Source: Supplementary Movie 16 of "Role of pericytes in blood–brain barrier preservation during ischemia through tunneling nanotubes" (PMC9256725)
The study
The authors co-culture human brain astrocytes with human brain pericytes or endothelial cells. They ask whether the cells form tunneling nanotubes (thin membrane bridges between distant cells, held off the substrate) and whether mitochondria pass between cells, in normal conditions and after cell stress.

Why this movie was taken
It belongs to the staurosporine experiments and is the vincristine condition. Astrocytes were treated with staurosporine (1 µM, 3 h), which induces apoptosis, washed, then co-cultured with untreated pericytes in vincristine (10 nM), a microtubule-depolymerizing drug. Blue: CellMask Orange, a plasma membrane dye loaded into the astrocytes before co-culture; it is internalized into vesicles over time. Red: MitoTracker Deep Red, a membrane-potential-dependent mitochondrial dye loaded into the pericytes before co-culture. Single panel, live fluorescence microscopy, 120 frames; the printed clock runs from 0 to about 15 min 28 s (about 7.8 s per frame if evenly spaced). The exact time after the start of co-culture and the scale are not given.

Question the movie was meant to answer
With vincristine present, what happens at and between the astrocytes and pericytes, and do labelled pericyte mitochondria move between them?

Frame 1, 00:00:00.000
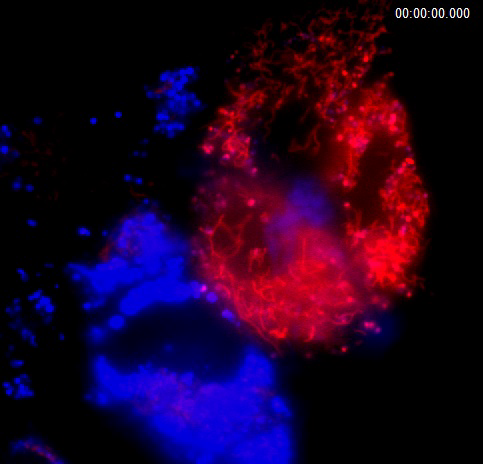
Two cell types of the blood-brain barrier are in close contact here: astrocytes stressed with staurosporine, and untreated pericytes. In PC12 cells, early-apoptotic cells receive mitochondria from healthy neighbours through tunneling nanotubes, which are actin-based and in stressed cells often contain microtubules (PMC4572865). Motors carry mitochondria over long distances along microtubules, so vincristine tests how far movement within and between these cells depends on those tracks. At 10 nM it may mainly blunt microtubule dynamics rather than remove every microtubule.

The astrocyte has internalized much of its CellMask, which fills crowded, partly swollen vesicles around a large dye-poor region, probably the nucleus. Smaller CellMask clusters nearby may be thin parts of other astrocytes or shed debris. The pericytes hold MitoTracker in dense networks, threadlike in places and more clumped or punctate in others, around several nucleus-like dye-poor regions, so more than one pericyte probably overlaps here.

The cells abut, and a row of CellMask vesicles, one overlapping MitoTracker, lies along their border. The astrocyte already carries weak, network-like MitoTracker in its vesicle-rich lobe and in a neighbouring CellMask cluster. Its large CellMask compartment has almost none, so spill-over from CellMask cannot explain it. Leaked dye staining the astrocyte's own mitochondria would look like this, as MitoTracker Deep Red can pass between cells without mitochondria (PMC13030966); earlier transfer would too. No distinct nanotube spans the gap, and one frame cannot show transfer.

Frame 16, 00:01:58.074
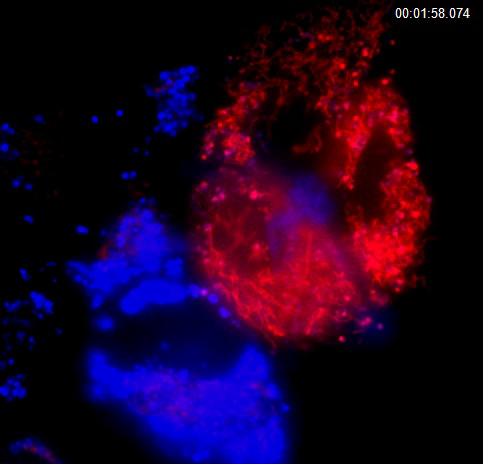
The pericyte reshapes its mitochondrial network locally while the contact with the astrocyte holds still. Over two minutes, MitoTracker-labelled threads near the border shift and come into view as longer, straighter strands, and the loop deeper in that cell loses definition. Residual microtubules, actin or slow cytoplasmic flow could move them, so motion alone does not show that vincristine failed; a small focus change probably contributes.

The CellMask vesicles along the border, including the one overlapping MitoTracker, keep their order and nearly their positions. They look docked or confined rather than in transit, and no mitochondrion visibly crosses. On the far side of the dye-poor region, a swollen astrocyte vesicle drifts outward from the elongated compartment and its fainter neighbour disappears from view, through fusion or leaving focus. The astrocyte otherwise keeps its shape, with no new blebbing or collapse.

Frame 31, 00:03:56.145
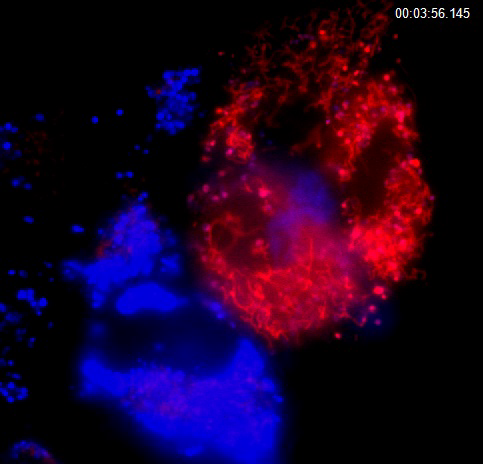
The astrocyte is shifting slightly away from the pericyte. Both its leading and trailing edges move the same way while several nearby CellMask particles stay put, so this looks like displacement of the cell body rather than apoptotic shrinkage. Actomyosin contraction could drive it; in other cells, microtubule loss raises RhoA-driven contractility, but that link is a guess here.

The border row of CellMask vesicles gradually loses its order. The elongated compartment draws back from it, and the vesicle overlapping MitoTracker fades from view. This weakens my earlier reading that the row was docked. The swollen vesicle on the far side dims too, so vesicles leaving the focal plane are likelier than delivery of cargo, and no mitochondrion visibly crosses.

In the pericyte, the straight mitochondrial strands near the border give way to curved, looping ones, consistent with slack or reduced microtubule guidance. The deeper loop is distinct again, so its earlier fading was probably focal. The network remains threadlike, without wholesale fragmentation.

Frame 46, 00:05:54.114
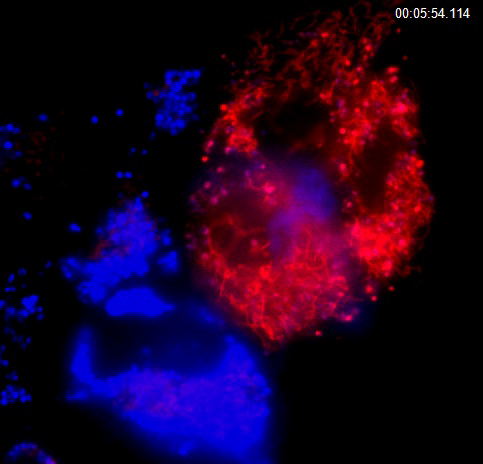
The astrocyte keeps translating away from its original position, and it is beginning to part from the pericyte. The astrocyte's vesicle-rich lobe and its flank beside the pericyte shift together, while nearby particles stay put. The pericyte's near side moves the same way only about half as far, so the overlap along the upper part of their border shrinks toward an edge-to-edge contact. Adhesion could drag the pericyte along, or each cell could be contracting by itself; neither is labelled.

The pericyte's lower outer margin, away from the astrocyte, draws in over the same two minutes, and its puncta come with it. This is local retraction of that margin more than a shift of the whole cell.

On the astrocyte's far side, the swollen vesicle and the faint signal beside it gradually join into a CellMask crescent around the dye-poor region. Vesicle fusion, crowding or membrane entering focus could produce this.

Border vesicles briefly sharpen, one with mixed signal, then blur again without visible mitochondrial delivery. Pericyte mitochondria near the border straighten again in places, so their looping was reversible rather than progressive loss of guidance. Neither cell shows terminal blebbing.

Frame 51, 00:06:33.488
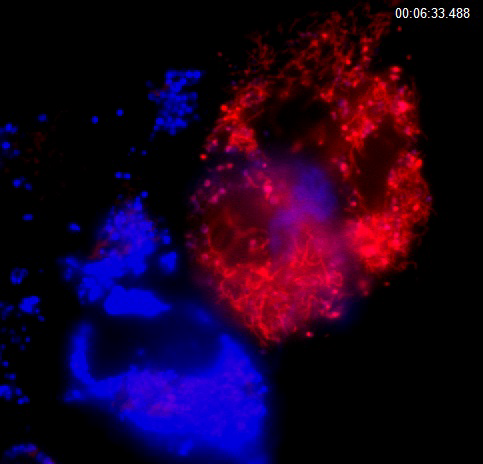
The pericyte keeps pulling in its free lower margin, now faster than the astrocyte is moving. MitoTracker-rich puncta along that margin and beside the cleft between the two mitochondria-dense lobes move progressively inward, and the CellMask haze beneath goes with them. The pericyte's opposite side stays almost in place. The astrocyte's flank and elongated compartment creep the same way, but only about half as far. Local pericyte retraction describes this best, with some drag through the contact still possible. Weakened adhesion or actomyosin contraction could drive it; vincristine may contribute, but without a control that is a guess.

The mitochondria are carried along as connected threads and loops without obvious new fragmentation, so much of their displacement reflects cell deformation rather than motor transport. At the border, the vesicles remain blurred and no mitochondrion visibly crosses. The astrocyte's CellMask crescent persists, which argues against a momentary focus effect, though fusion remains unproven.

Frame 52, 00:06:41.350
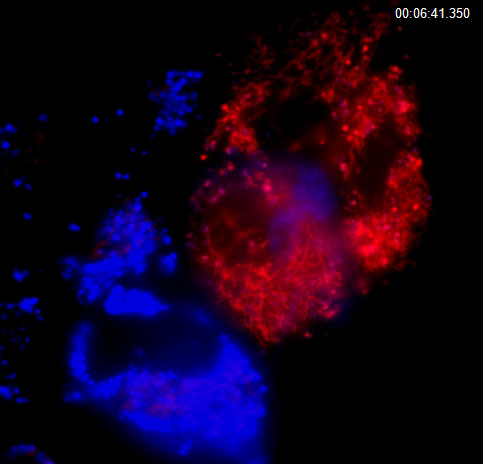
Over these eight seconds neither cell takes a clear new step. The pericyte's free lower margin and cleft puncta sit at most marginally further inward, too little to separate from frame-to-frame jitter, so in this interval its retraction is slow creep. The astrocyte's crescent, elongated compartment and flank hold their shape, with no new blebbing.

Both dyes dim abruptly by about a fifth across the whole field between these two frames, in both cell types and without any shift. Two dyes in different cells falling together points to a change in exposure or display, so the drop does not report depolarization, mitochondrial loss or lost membrane. Within the pericyte, the threads keep their overall layout, and the fainter haze and fine threads recede with the general dimming.

The broad, diffuse CellMask patch overlapping the pericyte's centre also stays in place. Its smooth, blurred form suggests an astrocyte part or CellMask-rich membrane above or below the focal plane, so mixed signal there is weak evidence of exchange. No mitochondrion visibly crosses the border.

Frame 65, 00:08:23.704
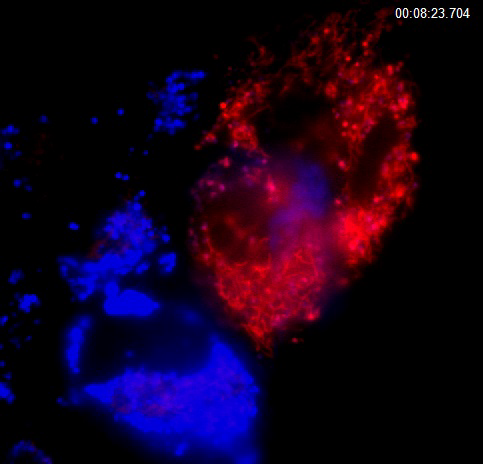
The pericyte's outer lobe gives way in a sudden recoil. It had been creeping inward, but between about 7:36 and 7:44 its outer flank jumps inward roughly ten times faster than in the preceding intervals. It moves again by about half as much in the next eight seconds and then settles back to creep. The inner lobe and the upper network shift far less, and the astrocyte shows no matching jump, so this is local and not movement of the dish. A fast step that decays fits release of an adhesion under tension, although neither adhesions nor actomyosin are labelled. The outer lobe moving alone also suggests that it may be a separate, overlapping pericyte.

Afterwards the margin between the lobes is straighter and the dye-poor region within the outer lobe is narrower. The tip beside the astrocyte does not retract; it becomes more pointed and extends slightly along the astrocyte's flank, as a point that still holds would. The mitochondrial threads crowd together but remain networked, so deformation of the cell explains most of their displacement.

The astrocyte slides the same way steadily, past nearby particles that stay put. Its CellMask crescent loses its visible link to the vesicle-rich lobe below, and its elongated compartment shortens beside a small knob; remodelling or focus could do either. No blebbing appears, and no mitochondrion visibly crosses despite the tip's proximity.

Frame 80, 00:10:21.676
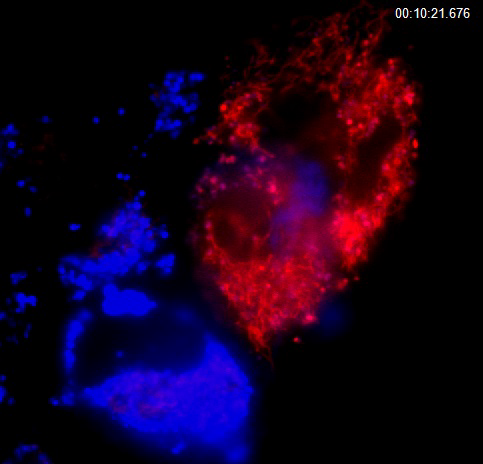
The pericyte's contraction tails off. The lower outer flank slants further inward until about 9:25 and then nearly stops, while the upper outer margin barely moves. The tip beside the astrocyte stays in place, with a fine MitoTracker strand projecting past it, alongside the astrocyte rather than into it. A retraction thread is plausible, but nothing shows it is a nanotube. Beside the cleft, a rounded, blurred CellMask body becomes distinct again. A similar blurred body lay at this margin at the start, so out-of-focus astrocyte membrane uncovered by the retreating pericyte is likelier than a new bleb.

The astrocyte slides on slowly, and its near flank eases further from the pericyte, leaving a clear gap along the upper part of their border. Its crescent becomes a chain of beads reaching back toward the vesicle-rich lobe, so the link I reported lost was probably only dim or out of focus. Crowded vesicles now fit better than one fused compartment.

MitoTracker in that lobe keeps its mottled pattern around small dye-poor spots. It brightens only a few percent, much as the pericytes do, so this is not a gain that points to arriving mitochondria, and none is seen crossing.

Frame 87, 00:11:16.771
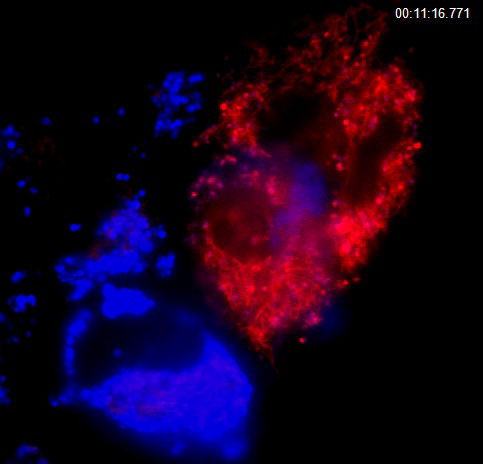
The pericyte's stalled contraction gives way to slight local spreading over this minute, so it was not a one-way collapse. Puncta on its outer margin and just below the cleft creep outward, while those on the astrocyte-facing side edge the opposite way. Easing of actomyosin tension or fresh protrusion could do this; a small focus shift may exaggerate it.

Within the outer lobe, a fine MitoTracker thread becomes visible along the inner edge of the dye-poor region, linking the mitochondrial masses above and below. It may have straightened or entered focus, but such threads show that the network stays extended in vincristine. The loop in the inner lobe blurs again, as it has before.

The blurred CellMask body by the cleft dims slightly instead of growing, which further weakens the bleb explanation. The astrocyte barely moves. MitoTracker persists in its vesicle-rich lobe, though the small dye-poor spots there lose definition. The pericyte's fine strand still runs beside the astrocyte, and no mitochondrion visibly crosses.

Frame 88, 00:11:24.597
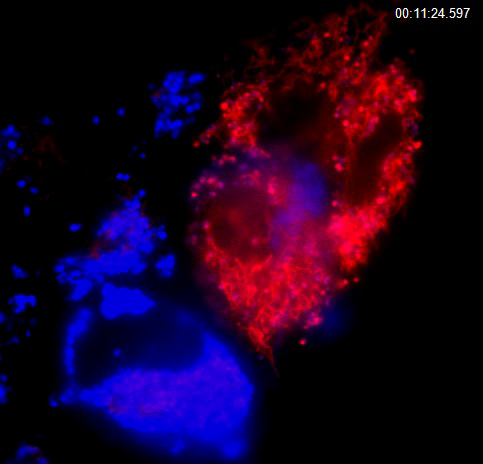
The pericyte neither resumes contracting nor clearly spreads over these eight seconds, so the stall continues. Its outer margin, cleft puncta and the mixed-signal puncta beside the dye-poor regions keep their positions to within jitter. Most of these vesicles therefore look confined rather than carried on fast, directed runs, although one short interval cannot separate a vincristine effect from ordinary pauses.

Both dyes brighten abruptly across the whole field, by roughly 15%, in both cell types at once and without any shift, the reverse of the earlier dimming. This again points to exposure or display. The crisper threads in the inner lobe, the stronger MitoTracker in the astrocyte's lobe and the slightly longer look of the strand at the pericyte tip can all come from it, so none of them shows repolarization, new mitochondria or a growing process.

The strand still runs along the astrocyte's flank without joining it. The astrocyte holds its shape, its faint MitoTracker shows no new discrete body, and no mitochondrion visibly crosses.

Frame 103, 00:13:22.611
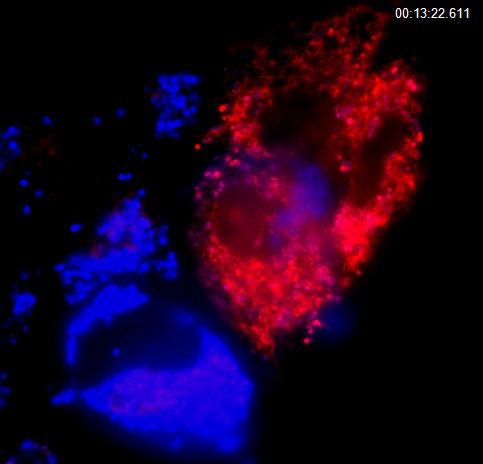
The astrocyte is consolidating its internalized CellMask membrane around the dye-poor region. Its large compartment and the beaded crescent close their gap by about 12:43, then form one continuous, lobed band that bends along the presumed nucleus. The band covers about the same area as the two bodies before they met, so they have joined each other rather than gained much new membrane. Progressive contact followed by loss of the notch fits tethering or fusion of endolysosomal vesicles, which could proceed over short distances without long microtubule tracks. This revives the fusion I had played down, but CellMask is at the display's ceiling inside the band, so boundaries between tightly packed vesicles would not show. The band's lower end stays separated from the vesicle-rich lobe, while a nearby oval body resolves into smaller vesicles, so merging is not general. The astrocyte's sideways slide has stopped, but its lower margin draws in slightly.

The pericyte's fine strand shortens or fades back toward its tip, making a stable bridge less likely. Its inner-lobe mitochondria stay networked, with threads about as long as before, so fragmentation is not supported. The thread along the outer lobe's dye-poor region becomes indistinct. The outer margin scarcely moves, and no mitochondrion visibly enters the astrocyte.

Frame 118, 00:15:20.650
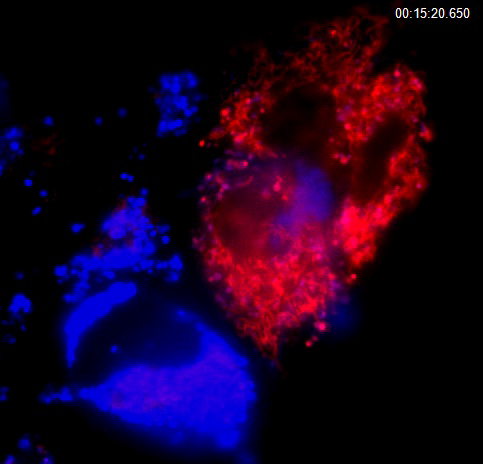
The astrocyte's merged CellMask band is relaxing into a single smooth body. Its lobes and notches disappear progressively and its upper end rounds off while the opposite end stays tapered. A fused membrane compartment would smooth this way under its own tension, which strengthens the fusion reading over tight packing. The evidence is the outline alone, because the signal inside is at the display's ceiling and could hide remaining boundaries. The cell's lower margin keeps drawing in a little. Small bumps now line the flank beside the pericyte; cortical vesicles or early small blebs are both possible, but the cell shows no general blebbing or collapse.

The pericyte resumes slow spreading: puncta on its outer margin creep outward farther than the slight drift shared by the stationary particles. Its inner-lobe mitochondria show longer connected threads and curves. The tip strand reappears and reaches farther, so it had not been lost, yet it still passes beside the astrocyte.

No labelled mitochondrion visibly crosses. The astrocyte's network-like MitoTracker dims slightly instead of increasing, so nothing suggests that more is being delivered.

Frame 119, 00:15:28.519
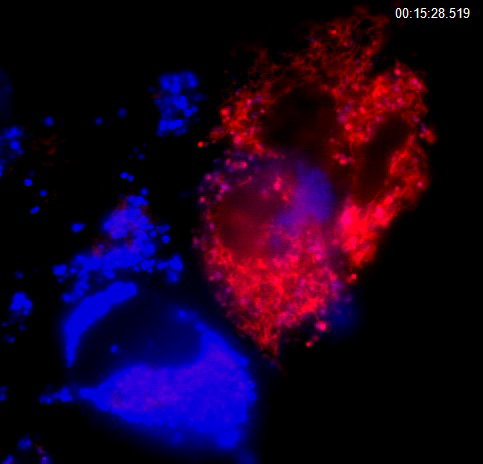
Neither cell takes a clear new step in the last eight seconds. The slow spreading is too gradual to resolve over one interval, unlike the earlier contraction, which included one sudden recoil. The pericyte's outer margin and mixed-signal puncta stay in place to within jitter. The fine thread along the outer lobe's dye-poor region is slightly clearer, so its earlier loss was probably defocus. The MitoTracker-labelled mass still shows several nucleus-like dye-poor regions, so its "lobes" may be separate, overlapping pericytes, and the cleft a boundary between cells.

The astrocyte's smooth CellMask band keeps its tapered form, consistent with a lasting merged compartment, and general blebbing is still absent. The tip strand still passes beside the astrocyte, and a gap remains along the upper part of the border where the cells first abutted.

Across the movie, mitochondria flex and move with their deforming cells, but none visibly crosses, and MitoTracker in the astrocyte shows no net rise relative to the pericytes. Without an untreated comparison, that cannot be credited to vincristine, and transfer before filming or outside the focal plane remains possible.

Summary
Staurosporine-stressed astrocytes sit against untreated pericytes, whose MitoTracker-labelled mitochondria form extended networks despite vincristine. The astrocyte packs internalized CellMask into vesicles around a presumed nucleus. From about 2 to 10.5 min the astrocyte crept away from its starting position; the border row of CellMask vesicles lost its order by 4–6 min, and a gap opened along the upper border. From about 4 to 9.5 min the MitoTracker-rich mass, probably several overlapping pericytes, drew in its lower and then its outer margin. Most of this was creep, but at about 7:36–7:52 the outer lobe recoiled abruptly. A tip beside the astrocyte stayed in place and sharpened. Adhesions resisting tension, one of them giving way, would explain this. The contraction stalled by about 9.5 min and partly reversed by 15:20. Mitochondria bent and moved with their cells without clear fragmentation. A fine strand, visible by 10:22, ran from the tip beside the astrocyte, faded and reappeared. In the astrocyte, separate CellMask bodies joined near 12:43 and smoothed into one crescent by 15:20. General blebbing or collapse never appeared within these 15 minutes, despite the stress. Whole-field brightness steps in both dyes at 6:41 and 11:24 are not biological.

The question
The movie answers partly. Both cell types stay close but part slightly along the upper border, with pericyte mitochondria flexing locally, and no labelled mitochondrion visibly crosses in either direction. No suspended bridge joins the cells; the strand at 11:24 and 15:28 passes beside the astrocyte. The astrocyte's vesicle-rich lobe already contains faint, network-like MitoTracker at 0:00, absent from its brightest CellMask compartment, so it is not CellMask spill-over. It shows no net rise relative to the pericytes over the movie. Leaked dye staining the astrocyte's own mitochondria could explain it, since MitoTracker Deep Red passes between cells without mitochondria (PMC13030966); earlier transfer or overlap in depth also could. Without an untreated comparison, one focal plane over 15 minutes cannot show that vincristine blocked transfer or left it unaffected.

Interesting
First, the astrocyte's CellMask bodies merge into a smooth crescent beside the presumed nucleus (8:23–15:28), with their combined area roughly conserved. Endolysosomal fusion could consolidate membrane without long microtubule tracks. I am moderately confident they merged, less so of the mechanism, because saturated signal hides internal boundaries. LAMP1 or Rab7 labelling with volumetric imaging would test it, and vincristine-free cells would show whether the drug matters.

Second, the pericytes contract and recoil suddenly at 7:36–7:52 while the tip beside the astrocyte holds and bears a strand. This could be tension releasing one adhesion while another leaves a retraction fibre, or the strand could be a nanotube precursor. In other cells, losing microtubules raises RhoA-driven contractility (PMC2705188), which vincristine might do here. The contraction and recoil are clear; their cause is uncertain. Paxillin and actin reporters, ROCK inhibition, a vincristine-free control and z-stacks to check whether the strand touches the substrate would help.

Third, pericytes hold mixed CellMask–MitoTracker puncta from 0:00 onward. They may have taken up astrocyte membrane, perhaps in vesicles, and directed some mitochondria to lysosomes. I have low confidence, because dye exchange or overlap could mimic this. Genetically encoded membrane and mitochondrial tags, conditioned medium and a lysosomal marker would separate these.

